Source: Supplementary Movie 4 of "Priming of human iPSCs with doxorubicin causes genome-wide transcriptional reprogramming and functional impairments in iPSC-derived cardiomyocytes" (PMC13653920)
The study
The authors give human induced pluripotent stem cells (iPSCs, line iPS(IMR90)-4) and cardiomyocytes derived from them (iCMs) short, low-dose pulses of the chemotherapy drug doxorubicin, and test what exposure before and/or after differentiation does to the cells.

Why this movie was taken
It is one of four live videos comparing treatments (mock, early only, late only, both). This one should be the double treatment: 18 nM doxorubicin for 2 h at the iPSC stage, then 144 nM for 2 h on day 7 of differentiation, filmed on day 9. Single panel, transmitted-light view of the culture with no fluorescent marker, 20x magnification, Leica DM IL LED microscope. Recordings were about 20 s at 60 frames per second; the file may have been re-encoded, and many frames are repeats. No clock or scale bar.

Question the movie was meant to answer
Do the cells in this culture contract spontaneously, and if so, where, how often and how regularly?

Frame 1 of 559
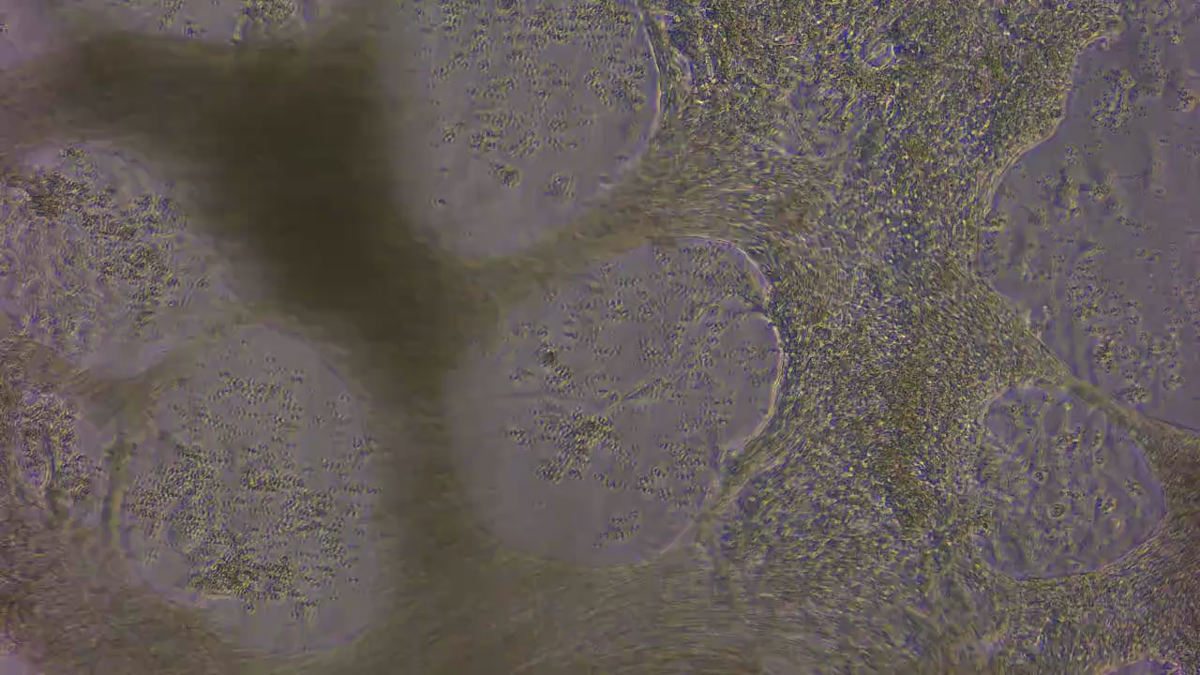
By day 9 of differentiation, this iPSC-derived culture has pulled itself into a connected network: a dense cell sheet, a much thicker ridge, and narrow bridges joining them around rounded openings. The openings hold scattered granular clumps, probably dead cells and debris with some attached cells. Their smooth, curved borders, and the cells aligned along the bridges, suggest the tissue is under tension. The ridge is dark and blurred, as expected of multilayered tissue rising above the focal plane, so its individual cells cannot be resolved.

Young iPSC-derived cardiomyocytes typically fire without a nerve or external pacing. Pacemaker currents and calcium cycling, poorly restrained by a weak resting potassium current, bring the membrane to threshold; calcium entry then triggers release from internal stores, and myosin pulls on actin. Gap junctions pass the excitation on, so a connected strand can beat as one.

Doxorubicin poisons topoisomerase II and can damage DNA and mitochondria. If this is the double treatment, the second pulse came two days ago, and the movie tests whether rhythm and coupling persist. Extensive tissue clearly remains, but the gaps cannot be blamed on the drug, since differentiating cultures often retract this way. With no marker, cardiomyocyte identity is unconfirmed, and one still cannot show beating.

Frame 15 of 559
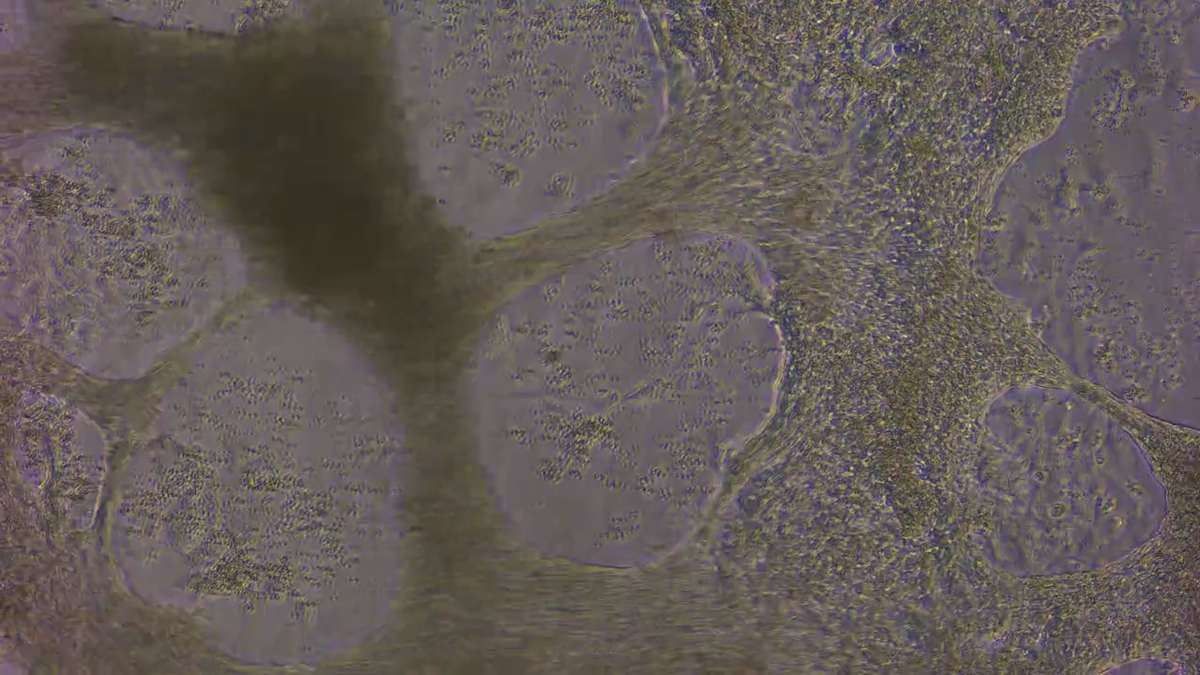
The tissue is moving mechanically, and its far side settles first. In the opening step the far strand and the dark tissue beyond it regain cell detail while the ridge is still displaced. Only in the next step do the ridge and its narrow stalk shift toward the dense sheet, as the bridges around the left-hand openings sharpen. Granular clumps in the openings stay in place and in focus, which argues against stage drift or refocusing. Each picture is held for about eight frames, so the motion comes in jumps and its true speed is hidden.

Crawling or slow retraction takes minutes, so this fits one phase of a muscle twitch, with actomyosin either shortening after calcium release or relaxing as the sarcoplasmic reticulum takes calcium back up. Which phase is still unclear, though detail returning region by region suggests tissue coming to rest. The bridges may be dragged passively, and fluid sway is possible until the motion repeats.

The ridge's earlier blur was not due to thickness alone; motion or a temporary height change probably contributed.

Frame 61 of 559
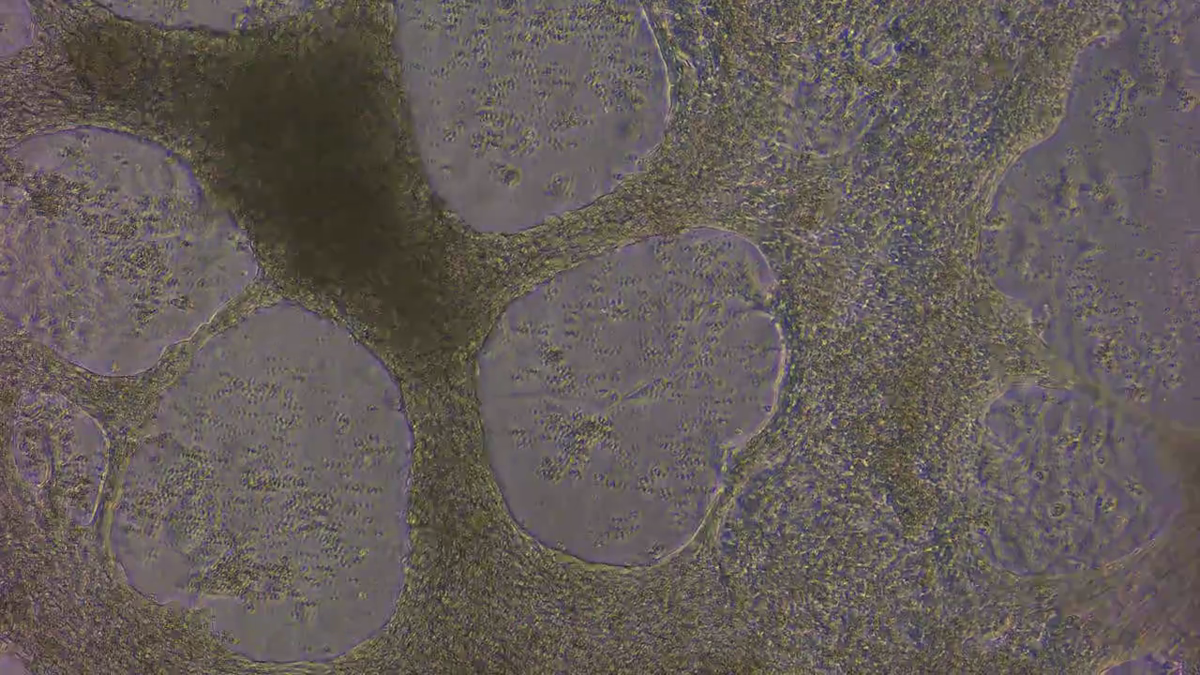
The ridge is finishing a twitch and coming to rest. Its stalk and the adjoining bridges slide a little farther toward the dense sheet, slow as their borders sharpen, and then stay still for the second half of this interval. That settles the earlier question of phase: the motion was most likely relaxation, with the sarcoplasmic reticulum taking up calcium and stretched neighbouring tissue recoiling, though a held contraction is not excluded until the next beat.

Then activity appears on the far side of the sheet. The strand between the two openings and the dark tissue beyond it blur and shift, and cells across the adjoining sheet lose some detail, while the ridge stays sharp and has barely moved. Whole-dish sway would not start in one region, so local contraction is the better reading.

The far strand is therefore active before the ridge visibly responds. In control iPSC-derived monolayers excitation travels at about 9 to 11 cm per second (PMC7844414), which would cross a field probably no wider than a millimetre in about ten milliseconds. A lag visible here suggests separate pacemakers or slow conduction. One event cannot decide, or implicate doxorubicin.

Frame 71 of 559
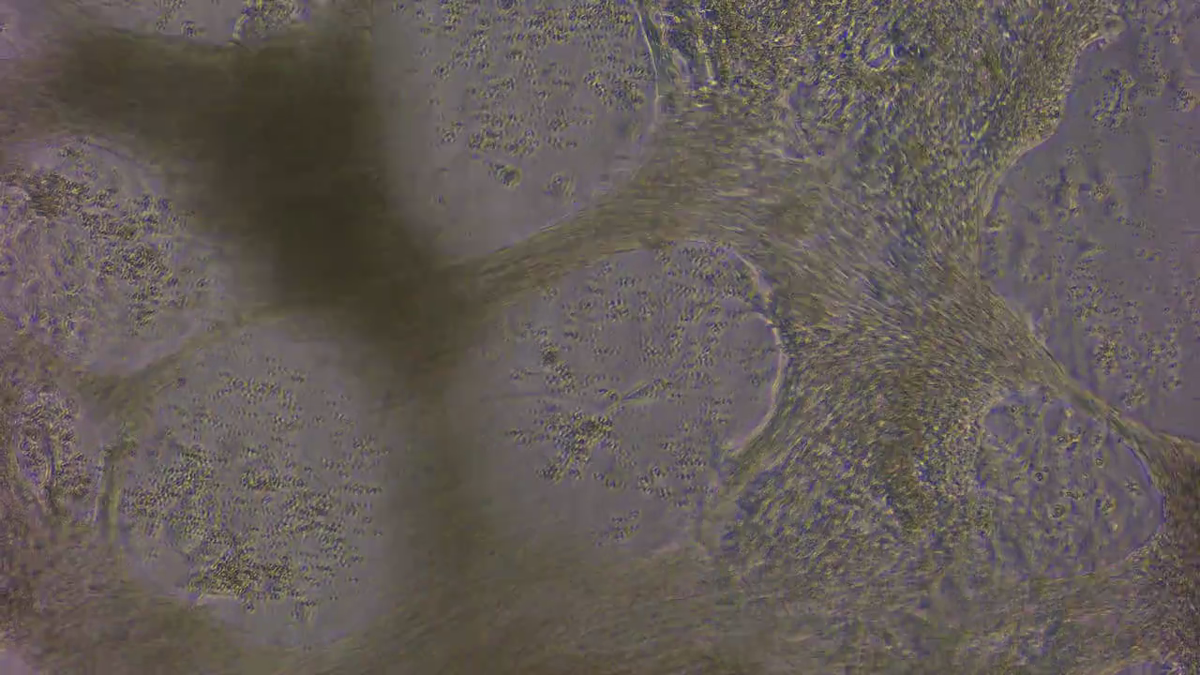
The culture beats again, and this time nearly the whole network takes part. The ridge, at rest a moment ago, jerks toward the dense sheet, while the sheet shears and the tissue beside the far strand is displaced. The ridge then swings back past its resting place, blurs strongly and draws its bridge to the sheet taut. Clumps in the openings stay put, so a repeated local movement makes fluid sway unlikely, and the return to a displaced, blurred state like the opening one supports relaxation in between.

Two phases in opposite directions suggest sequential activation: the sheet or far side probably shortens first and tows the ridge, then the ridge shortens and pulls back. Elastic recoil could contribute, and identical frames hide the exact delay.

The far strand's earlier movement, which was already spreading into the sheet, was therefore probably this beat's leading edge, making delayed conduction at least as plausible as separate pacemakers. Shearing alone cannot show whether the sheet's cells contract or are dragged.

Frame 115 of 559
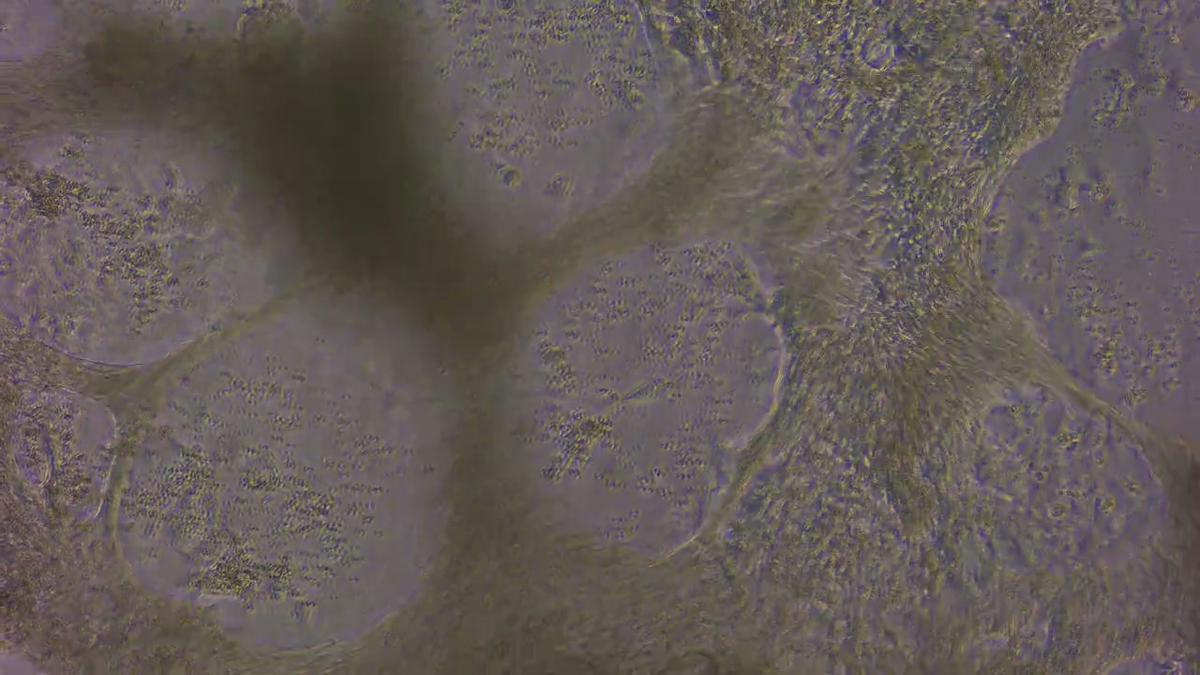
The network completes its swing, relaxes fully, then fires again. The ridge first travels still farther from the dense sheet, then drifts back and slows with crisp borders. That drift takes several pictures, whereas the next tow takes only one or two. Quick pull and slower recovery fit calcium-triggered shortening followed by calcium reuptake, and the return to the same sharp state makes a held contraction there unlikely.

The new beat opens like the last. While the ridge and sheet still show cell detail, the dark tissue beyond the far strand begins to soften; then the strand and sheet blur and the ridge is drawn toward the sheet. The bridge between them shortens and its root in the sheet puckers, while the thin bridge on the ridge's other side is drawn out. Muscle can pull but not push, so the far side, sheet or bridge probably contracts first and tows the ridge, supporting a repeated activation route.

This pull follows the last by 40 to 48 frames, as closely as eight-frame holds allow. The ridge rested less than before, but so few beats leave regularity open.

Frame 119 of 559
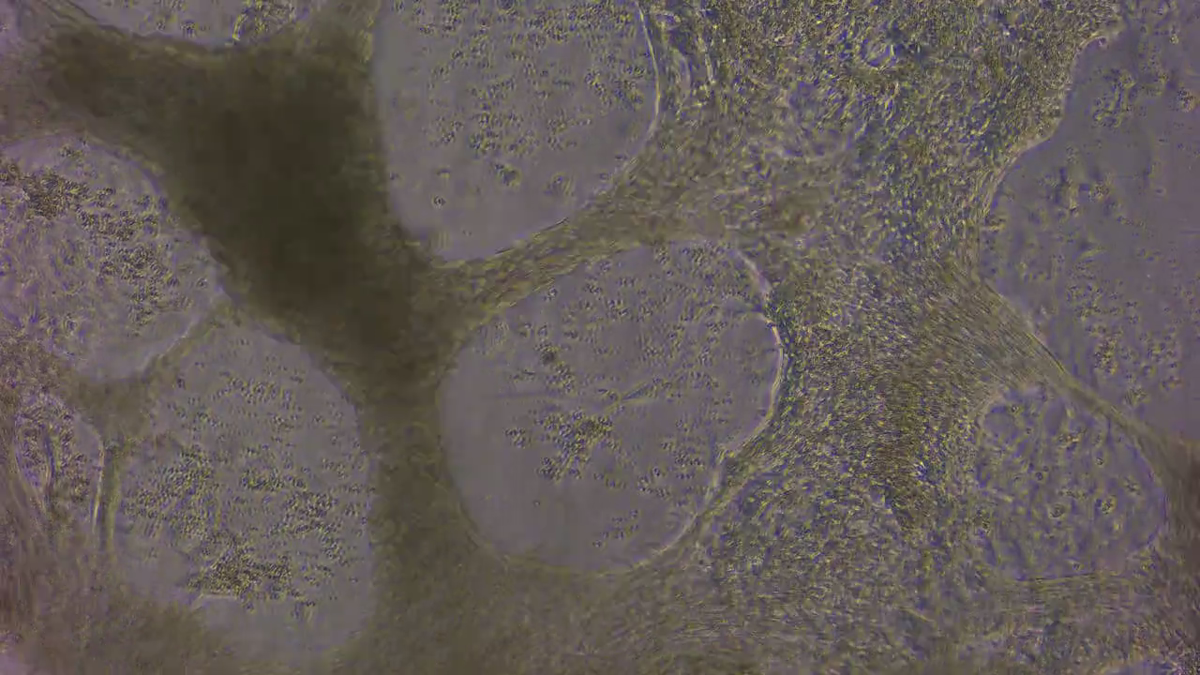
The beat reverses into its second phase: the ridge is pulled away from the dense sheet. Its stalk shifts with it, the bridge to the sheet lengthens, the puckered root in the sheet smooths out, and the thin bridge on the opposite side shortens. The whole swing falls between two successive pictures, the first of them repeated, so its speed cannot separate active pulling from relaxation. Direction says more: the ridge passes its resting place and ends well on the other side, which the sheet letting go cannot do alone. The ridge, or the tissue beyond it, is probably shortening now, with recoil of the stretched thin bridge helping.

The same order in two successive beats supports a repeatable activation route, from the sheet or its bridge toward the ridge, with delayed but preserved coupling. In the first beat's swing the ridge was badly blurred; here its edges are crisper because it is probably near the end of its travel, where tissue slows before turning. Tissue beyond the left openings is blurring, consistent with activation there.

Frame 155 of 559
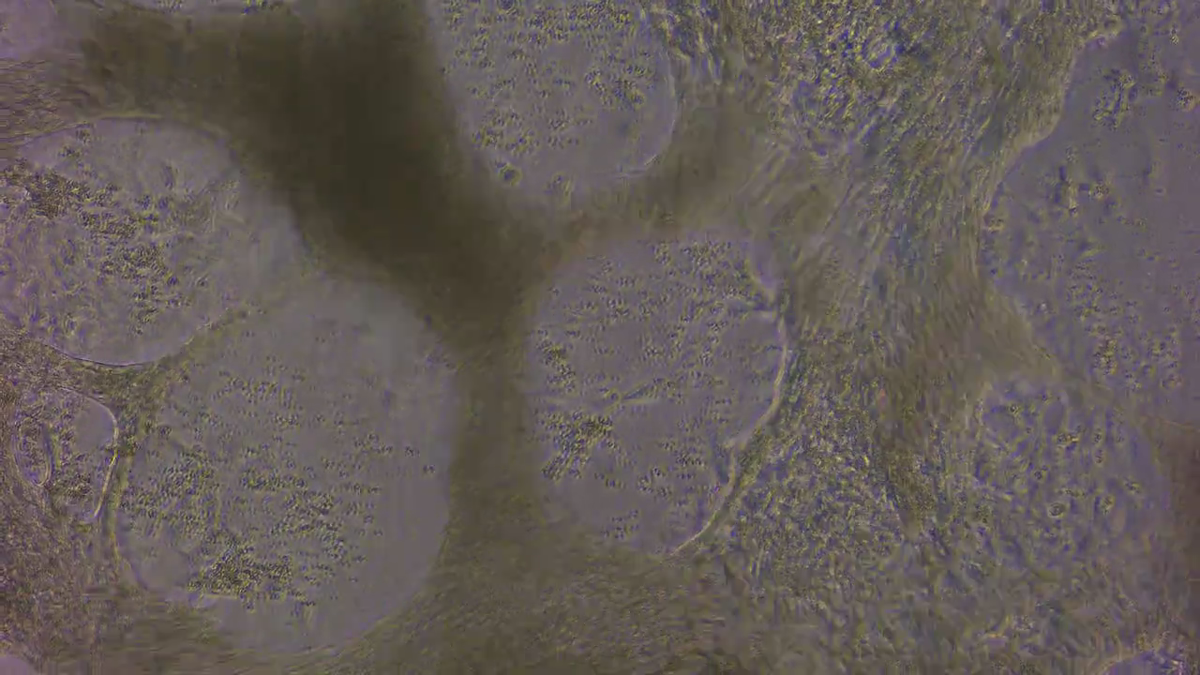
The network completes one cycle and starts another beat. From its position pulled away from the dense sheet, the ridge swings back, regains crisp borders and then stays nearly still, as expected when calcium is cleared and crossbridges detach.

The new beat again begins on the far side. The far strand, the dark tissue beyond it and much of the sheet blur while the ridge is still close to rest, and only then is the ridge towed to full pull. The bridge to the sheet shortens and appears thicker, and the central opening's sheet-side margin folds inward near that bridge. That favours active shortening of the bridge and adjoining upper sheet over the whole sheet sliding as one piece, though blur and passive compression could contribute. The thin bridge on the other side is probably being stretched.

Three beats with this opening make a repeatable activation route likelier, probably led from the far strand. Their spacing is broadly similar, roughly 40 to 50 frames, weakening my hint of irregularity, though repeated frames limit precision.

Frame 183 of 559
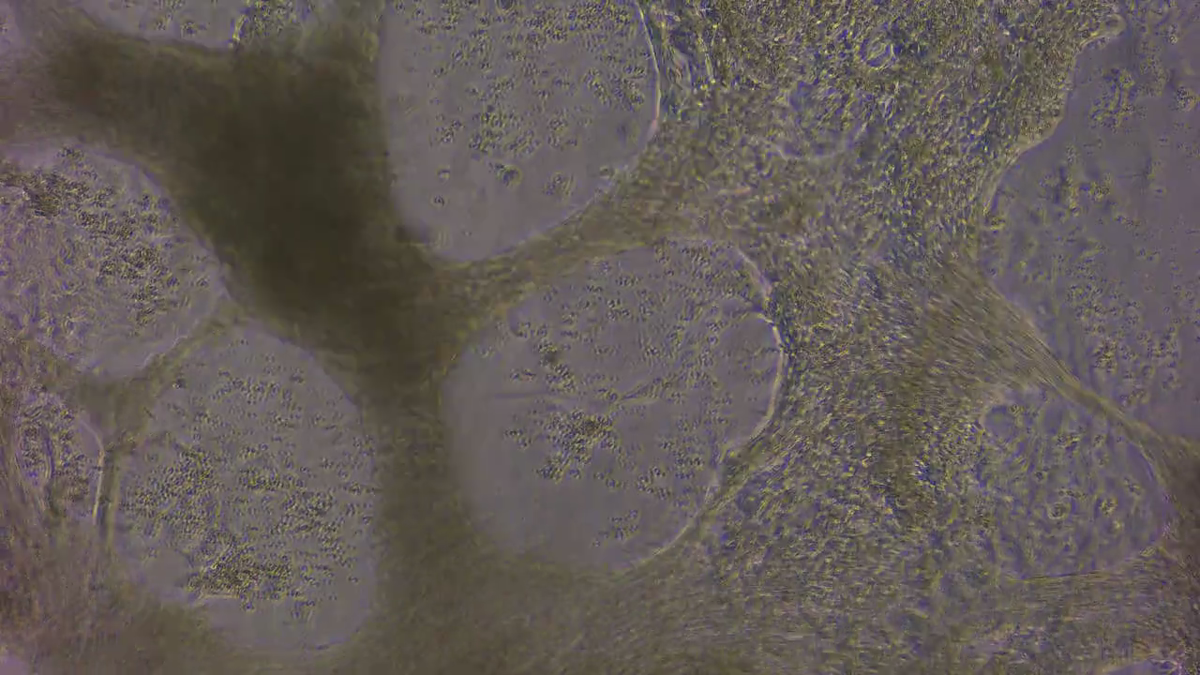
The network appears to complete one beat and go through another unusually soon, but the recording jumps here. The ridge swings away from the dense sheet, is next seen already drifting back, and then the sheet blurs and the ridge is towed to full pull and swung away again. These early stages flash past in pictures held only three or four frames instead of the usual eight. The swing's far end and the crisp rest, both seen in earlier cycles, are absent.

An early beat, from a second pacemaker or re-entering excitation, would cut short the rest, but could not make the relaxation before it run several times faster. The pictures match stages of the earlier beats, spread there over about 40 frames, so lost or compressed pictures are the likelier cause. The usual 40 to 50 frame spacing may therefore still hold.

The far strand and sheet blur with the onset and recover as the ridge swings away, favouring coupling over independent rhythms, although mechanical pulling could also link them. The ridge's unchanged blur within each hold is one picture repeated, so it says nothing about sustained contraction. None of this identifies a doxorubicin effect.

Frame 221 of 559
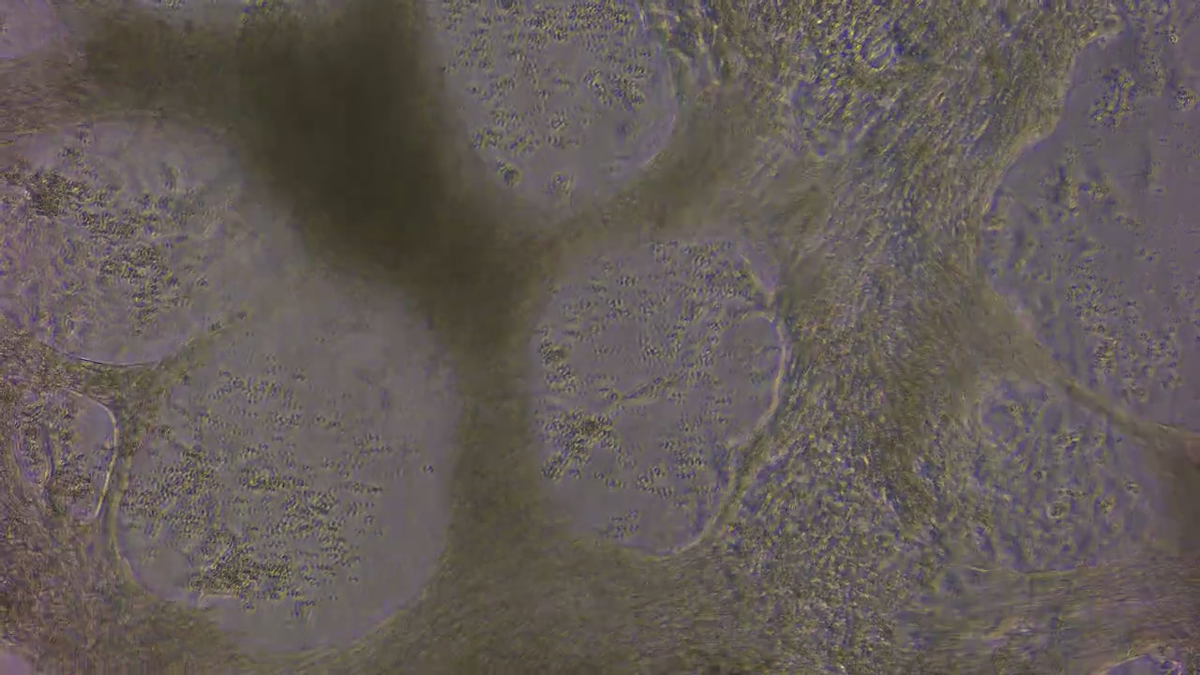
The network recovers fully, then fires again with its usual opening movement. The ridge first stays pulled away from the dense sheet, then drifts back to rest and regains sharper borders, as expected when calcium is cleared and crossbridges detach. The far strand has settled well before the ridge returns, so the tissue seems to let go in the order it was activated.

As the ridge reaches rest, the upper sheet loses cell detail, and the ridge is then pulled far toward the sheet. Its bridge shortens, the sheet streaks, and the central opening narrows mainly from the ridge side. The tissue beyond the left openings keeps its borders, so it is probably still relaxed.

This pull comes about 40 to 48 frames after the previous onset, within the usual spacing. A dominant pacemaker that had kept its rhythm throughout would explain that.

Streaks in the sheet run with its movement, so they mark cells in motion during each exposure. Contraction may also lift the ridge out of focus, but this view from below cannot separate the two.

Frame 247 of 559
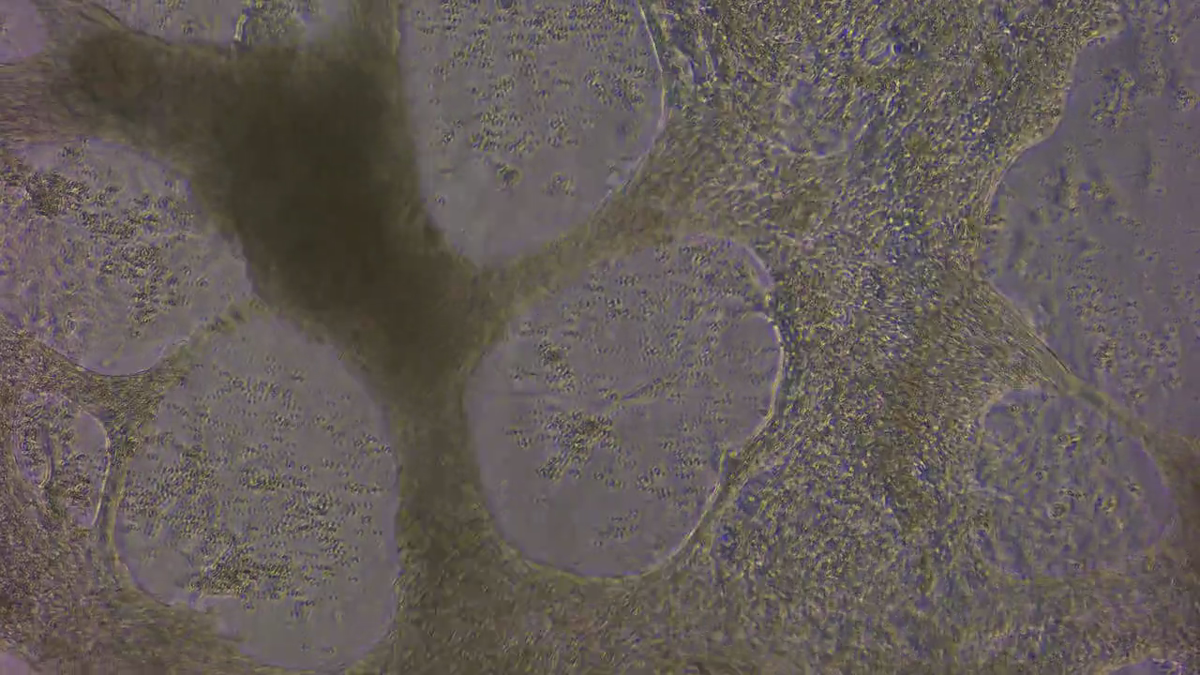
The network finishes one beat and fires another before the ridge has come back to rest. The ridge first swings away from the dense sheet. While it is still displaced, the far strand and upper sheet lose their cell detail again, and the next picture shows the ridge at full pull, far beyond its resting place, with the sheet streaked, the opening's margin folded and the thin bridge stretched. This is a complete tow, not recoil, which should bring the ridge back only to about rest.

The two pulls lie about 24 frames apart, and the pictures between them keep the normal eight-frame hold. The sheet visibly starts before the ridge has returned, whereas in earlier cycles it began with the ridge at rest. That makes this a good candidate for a premature beat, from a second pacemaker or re-entering excitation, although a lost picture cannot be ruled out. The tissue beyond the left openings had regained its borders, so that side had recovered enough to be stretched.

The return then passes in two or three frames, far quicker than any earlier relaxation, so pictures are probably missing there. The ridge ends sharper but still short of rest.

